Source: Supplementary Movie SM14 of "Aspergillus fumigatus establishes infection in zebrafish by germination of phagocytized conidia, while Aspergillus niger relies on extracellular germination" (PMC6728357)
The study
The authors inject spores (conidia) of the fungi Aspergillus niger or Aspergillus fumigatus into the hindbrain ventricle of living zebrafish embryos about 28 to 30 h after fertilization, and compare how the two species interact with macrophages and neutrophils.

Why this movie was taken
It is one of several recordings of macrophages in embryos given A. niger; no macrophage-depleting treatment is mentioned for it. Green is macrophages, most likely the Tg(mpeg1:EGFP) line used for the companion A. niger movie. Red is the fungus, which carries a red fluorescent protein (called mCherry in the text, dsRed in the strain table). The usual dose is 150 conidia. Grey is transmitted light. Single panel, confocal time-lapse with a 20x objective, embryo anaesthetised and held in agarose. The printed clock runs from 07:00 to 15:45, read as hours:minutes after infection; 76 frames, so about 7 min apart if evenly spaced. No scale bar.

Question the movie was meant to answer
What do the macrophages and the injected fungus each do over this period, and where are they relative to each other?

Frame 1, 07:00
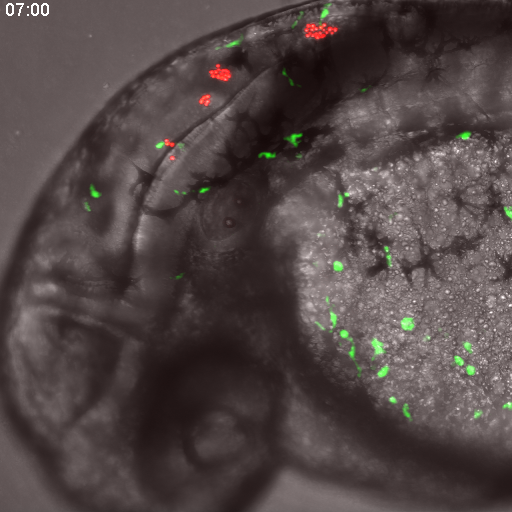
The system is a living zebrafish embryo, roughly a day and a half old, whose early defence against fungus rests on innate phagocytes. In zebrafish generally, primitive macrophages mature on the yolk surface and then spread through the head by crawling or in blood. They can engulf conidia and hold them in phagosomes, while spores that escape control swell and send out hyphae. The hindbrain ventricle, a fluid-filled cavity behind the midbrain and dorsal to the ear, confines the inoculum, so macrophages must enter it from surrounding tissue. The movie tests whether they arrive, contain the *A. niger* conidia, or let them germinate.

At 7 h, the fungus is still in spore form: the reporter marks rounded conidia in several separate clusters along the hindbrain, with no hyphae visible. Most macrophages remain over the yolk, some rounded and others elongated or branched, as expected of a mixed resting and crawling population. Only a few lie near fungus: one abuts a small group at the front of the hindbrain, and another lies just above the largest, rearmost cluster. The big clusters show no clear macrophage outline around them, so they are probably mostly extracellular clumps, though dim or thinly stretched macrophages could be missed and this projected view cannot prove uptake.

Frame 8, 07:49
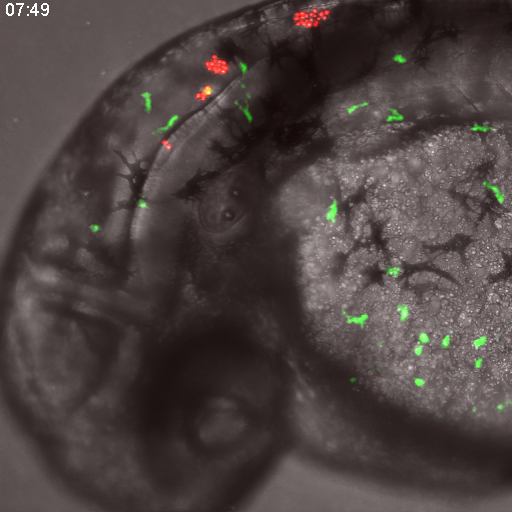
Macrophages are now surveying the hindbrain, and one carries conidia from one group to another. Macrophage signal covers two front conidia at 07:07 and has lifted them off their neighbours by 07:14. At 07:21 the pair lies under macrophage signal beside the small middle group, about eight conidium widths away. The front group loses as much spore area as the middle group gains, so this is transport rather than loss from view. It implies firm attachment or uptake, although the pair may have passed to a macrophage already waiting there. From 07:28 to 07:49 signal stays on part of the enlarged middle group; overlap in projection still cannot prove a phagosome.

Elsewhere contacts are brief: macrophages overlap the rearmost cluster at 07:07 and partly at 07:21, then leave. Others near the ventricle are stretched out, as crawling cells are, without settling on the two large clusters. Those clusters stay compact, and no clear hyphae are visible.

Yolk macrophages keep changing place and switching between round and elongated shapes, with no mass movement toward the fungus, which argues against strong long-range recruitment so far.

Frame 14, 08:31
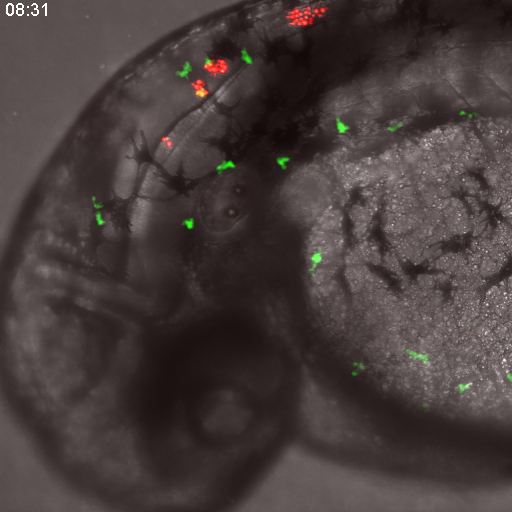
The conidia are starting to germinate while one small group stays under steady macrophage contact. Short tapering projections, probably germ tubes, appear on the rearmost cluster from about 08:03 and are clear there and on both middle groups by 08:24, whereas the two front conidia stay round. Polarised growth therefore begins at about eight hours, in clusters with no settled macrophage as well as in the contacted group.

Macrophage signal overlaps the middle group at every time point, now for about an hour, and the group changes shape as the overlap moves from its upper to its lower side. This strengthens the case for firm attachment or uptake, probably by a cell that is dragging or rearranging the spores.

Elsewhere macrophages pass near the rearmost cluster between 08:03 and 08:17 without clear overlap. By 08:31 one touches the larger cluster beside the middle group and two others flank it, but none encloses it.

Yolk macrophages thin out from about eleven to six, but the number elsewhere barely changes (eleven to twelve). Several lie around the ear, yet this is not a visible shift from yolk to head; cells may have left the imaged region or depth.

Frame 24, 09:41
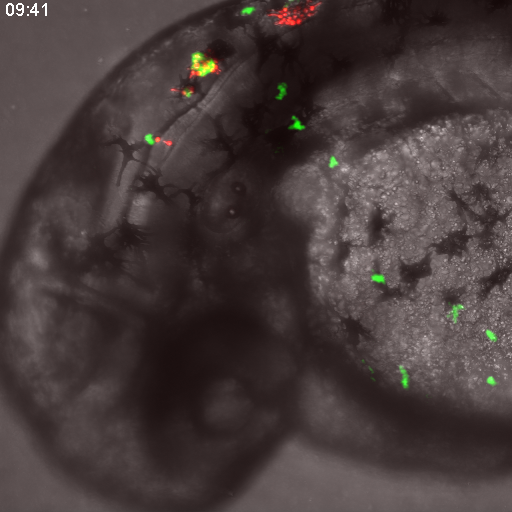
Macrophages begin to mass on spores that are already sending out germ tubes. The projections lengthen on both middle groups and on the rearmost cluster, which bristles with filaments by 09:41. One front conidium tapers by about 09:20 and bears a clear germ tube by 09:41, more than an hour after the first ones elsewhere, so germination is staggered.

Macrophage signal spreads over the larger cluster beside the middle group between 08:59 and 09:06 and persists to 09:41, so one or more cells have settled there, although projections still protrude. As it spreads, swollen spores from the small middle group appear strung toward the larger cluster and then on its lower edge, so the attached cells are probably pulling spores across. The small group shrinks accordingly, and a dark pigment cell also masks it. It loses clear macrophage overlap from 08:59 to 09:20 and regains it by 09:27, which weakens my case for stable uptake. Coverage need not prevent germination: in zebrafish larvae, A. fumigatus spores germinate inside macrophages and macrophage clusters (PMC10863406).

Contacts at the front remain intermittent, and the rearmost cluster is only visited. Macrophages reappear over the lower yolk by 08:45, so the earlier thinning was not a lasting departure.

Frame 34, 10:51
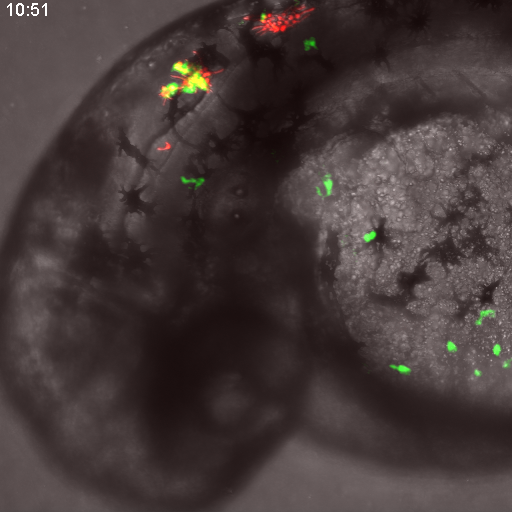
Macrophages are massing on the two middle fungal groups, but they are not stopping germination. Macrophage signal on the larger group stays heavy throughout. By 10:30 it extends onto the smaller group, and by 10:51 the two groups lie closer together under several macrophage lobes, probably because the cells are pulling the spores together. Straight hyphae still project beyond these lobes from about 10:16, so at least part of the fungus is not enclosed and is probably outgrowing what a phagosome can hold.

At the front, one conidium appears displaced forward beside a macrophage at 09:55 and is gone from view by 10:02, which suggests removal by that cell. The other, mostly left alone, grows into a short curved germling. The rearmost cluster lengthens its filaments with only marginal macrophage contact.

Macrophages also cross the tissue between yolk and hindbrain, and an elongated one reaches the larger group by 10:37. This supports some recruitment, although others remain on the yolk.

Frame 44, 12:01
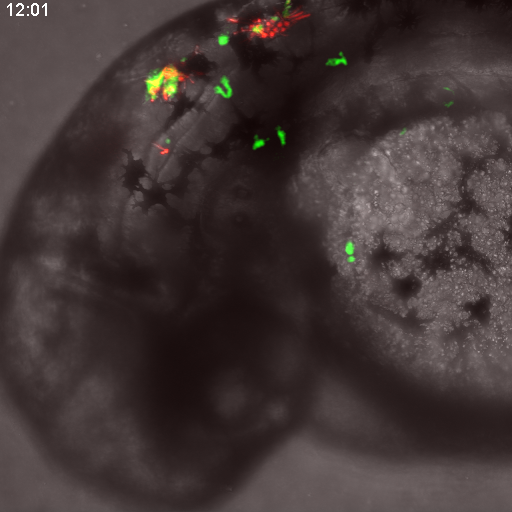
Macrophages are gathering the two middle fungal groups into one mass while more cells move toward the hindbrain. The groups, spread and lobed at 11:05, draw into a cluster about a fifth smaller in length and height by 12:01. Its centre shifts forward by two to three conidium widths while the nearby front germling barely moves, so this is not embryo drift. The attached cells are probably pulling the fungus together, although part of the mass blurs at 11:47 to 11:54 and then sharpens again, so some of the change is in depth. Hyphae still stick out at 12:01.

The front germling lengthens and straightens between 11:26 and 11:47 without lasting macrophage contact. A cell passes close at 11:05 and has moved on by 11:12. A macrophage reaches the rearmost cluster's front edge at 11:19, and signal then stays on the front part of the cluster from 11:26, the first lasting contact there. By 12:01 another macrophage lies along the rear hyphae and a rounded one stands just ahead.

From 11:40 several macrophages occupy the tissue between yolk and hindbrain while the yolk empties. This strengthens the case for recruitment, although the earlier thinning reversed and individual paths cannot be followed.

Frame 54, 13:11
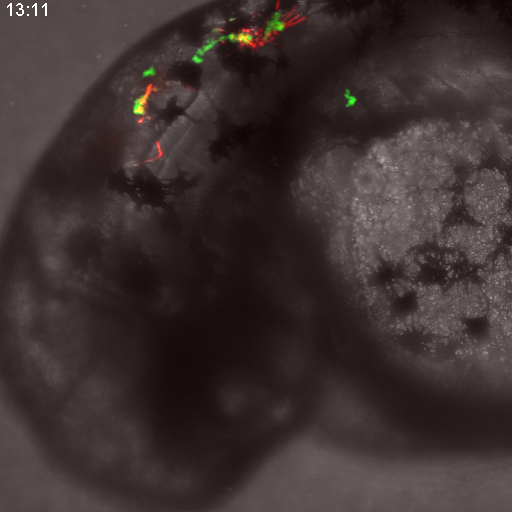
Macrophages are now converging on the rearmost cluster while their hold on the middle mass loosens. The rounded cell just ahead of the cluster reaches a separate fungal filament there by 12:15 and covers it from 12:22, so the approach and capture of one target can be followed. Signal also lies on the rear hyphae from 12:08, and overlap on the whole cluster roughly triples between 12:01 and 12:57. At 13:11 a long segmented signal, one moving cell or several in line, extends from the cluster's front toward the middle mass; its direction of travel is unclear. Hyphae still fan out beyond the covering cells, so contact has not visibly cleared this fungus.

Macrophages in the tissue between yolk and hindbrain move inward, and one meets the rear of the middle mass by 12:36 to 12:43, which fits recruitment. By 13:11 that tissue is clear and one cell remains above the yolk, well behind the ear. The yolk is empty at most time points, but the ear has gone out of focus, so some cells may have left the imaged depth.

The middle mass splits into lobes by 12:22, then becomes an arched strand under heavy macrophage overlap. By 13:11 the overlap covers mainly its front end, and an out-of-focus glow marks where its rear was, so at least part of the apparent shrinkage is movement in depth.

The front germling, without lasting contact, shows a second arm that appears at length within one time step by 13:11, so it swung into view rather than growing then.

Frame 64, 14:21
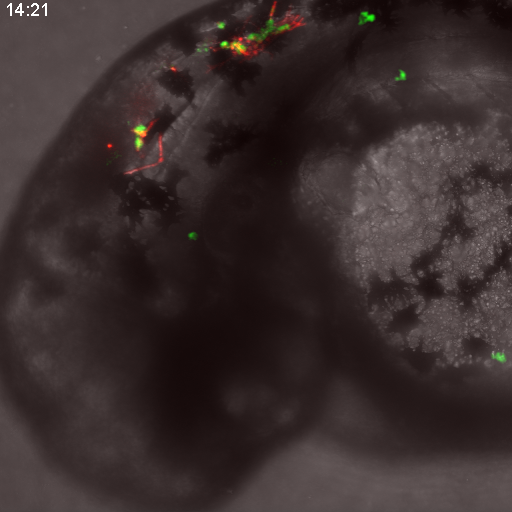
Macrophages are joining the rearmost cluster one after another, while part of the middle mass moves forward. A cell behind the ear, above the front of the yolk at 13:18, moves toward the cluster, becomes branched by 13:32 and joins the macrophages on it at 13:46. A second follows and has merged by 14:00, and a third is closing in at 14:21. So few cells occupy this tissue that the paths can be followed, which is good evidence of recruitment, although another cell there drifts closer without arriving. Macrophage signal stretches along the hyphae, yet they still fan out beyond it.

On the middle mass, a macrophage overlaps the thin rear hyphae at 13:25 to 13:39. These disappear at 13:46 as the main strand blurs, and the strand returns sharply at 14:07, so a change in depth explains much of the loss. By 14:21 the sharp part lies farther forward with macrophages attached, consistent with dragging. Two fungal spots at its old position at 14:14, and a lasting glow there, show that some fungus stayed behind, outside the imaged depth.

The front germling lengthens both arms without lasting contact, which fits escape from macrophages. A round fungal spot ahead of the middle mass is first a blur at 13:32 and sharpens by 13:53, so it came into focus rather than forming then; its origin is unclear.

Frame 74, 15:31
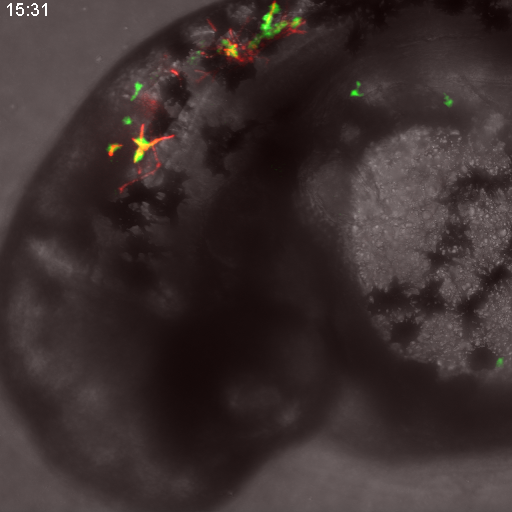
The fungus held by macrophages is now growing out of their grip. On the middle mass, macrophage bodies stay over the core throughout, yet the rearward hypha already present at 14:21 lengthens by roughly half by 15:17. A second arm, blurred from 14:28, sharpens by about 15:17 and completes a star by 15:31, so that one at least partly came into focus. Contact has not stopped tip growth, probably because these hyphae are too long to engulf.

The round fungal spot gains macrophage signal at 14:42 and then becomes elongated with it. This suggests capture or uptake, possibly followed by germination. The germling's front arm lengthens modestly and bears a short side branch by 14:56, still without attached cells.

At the rear cluster, the third cell merges by 14:35 and a fourth, approaching at 15:03 to 15:10, has merged by 15:17. Macrophages spread along hyphae, including one that was bare at 14:21. Thin hyphae still project on the cluster's front side.

Two macrophages stand just behind and above the middle mass by 15:31. One is probably the cell that moved from above the ear at 14:56 to the hindbrain edge by 15:10 and was near the mass by 15:17, so recruitment reaches this fungus too. Other cells remain on the yolk and behind the ear.

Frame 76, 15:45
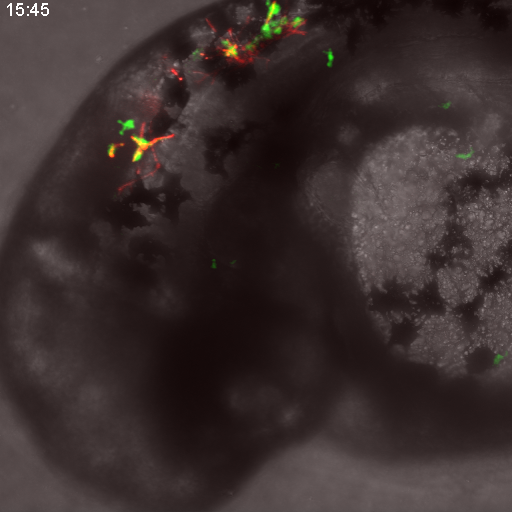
Macrophages are still being drawn toward the fungus, but established hyphae persist wherever they are held. A cell in the front of the trunk behind the ear moves upward and forward at each step, ending close to the rearmost cluster without touching it. It comes from the same side as several earlier arrivals, which supports local recruitment. Behind the middle mass, the elongated macrophage approaches and becomes branched by 15:45, still short of clear contact. Its rounded neighbour is no longer separate from 15:38, so the two may overlap, or one may have left focus.

The star-shaped mass keeps its macrophage-covered core and bare arms, with no clear growth in 14 minutes. The small captured fungus ahead of it shows a bare arm by 15:45, consistent with germination despite contact, though it may only have turned. At the rear cluster, a stretched macrophage shortens into lobes and uncovers part of a hypha, so its coverage is dynamic.

The germling remains unattended, and other macrophages are still on the yolk. Over the whole movie, macrophages gather, move and partly cover *A. niger* but do not visibly clear its main masses. Killing or slowed growth cannot be judged without a viability marker or macrophage-depleted comparison.

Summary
Macrophages in this embryo gather on *A. niger*, move it and partly cover it, but fail to stop its switch from spore to hypha. At 07:00 the fungus is rounded conidia in separate clusters, and most macrophages lie over the yolk. Between 07:07 and 07:21 a macrophage carries two conidia from the front group to the small middle group; other contacts are mostly brief until about 08:30. Germ tubes appear from about 08:03 and are clear on all but the front conidia by 08:24, before macrophages settle on the larger middle group at about 09:06. Between 11:05 and 12:01 the attached cells probably pull the middle groups into a tighter mass and shift it forward. The rear cluster has lasting contact from 11:26, signal on its rear hyphae from about 12:01 to 12:08, and about three times the overlap by 12:57. From 13:11 single macrophages travel from behind the ear and join it in turn. Hyphae still extend beyond the covering cells: the middle mass lengthens an arm between 14:21 and 15:17. Germinated fungus probably outgrows engulfment, but killing was not measured.

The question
The movie answers this partly. The fungus is conidia at 07:00, bears germ tubes by 08:24 and hyphae by 12:01, and persists to 15:45. Macrophages begin largely away from it. By 12:01 they overlap the middle mass heavily and the rear cluster's front part; at 14:21 and 15:45 they lie on both, with bare hyphae projecting. The front germling grows without lasting contact. Relative position in the plane is therefore clear. Firm attachment is shown where cells carry spores, but uptake is not, because projected overlap cannot separate internalised fungus from attached fungus. Recruitment is supported late on, when at least four cells can be followed to the rear cluster. The emptying of the yolk is weaker evidence, because an earlier thinning reversed and the imaged depth shifts. Killing or growth restraint cannot be judged without viability markers or matched macrophage-depleted embryos; in larvae given *A. fumigatus*, macrophages partly restrain hyphae (PMC10863406).

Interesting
Macrophages relocate fungus. Two conidia change groups under macrophage signal by 07:21, of which I am confident, and the sharp part of the middle mass moves forward relative to the germling (12:01 to 14:21) with macrophages attached. For the second I am less sure of the cause, since some fungus stayed behind out of focus. They may carry fungus to new sites as well as gather it. Volumetric tracking against fixed landmarks, with and without macrophages, would test it.

The front germling forms long arms with almost no attached macrophages, although cells pass nearby. Macrophages may respond more to large clusters, or the germling may lie at a less accessible depth. Confidence is low, from one germling. Injecting single versus clumped spores and measuring contact time in three dimensions would separate these.

A round fungal spot gains macrophage signal at 14:42, then elongates and shows a bare arm by 15:45. This could be late germination inside a macrophage, but reorientation or a change of focus is possible. Confidence is low to moderate. Faster z-stacks with phagosome-membrane and fungal cell-wall labels would show whether a hypha breaks out.

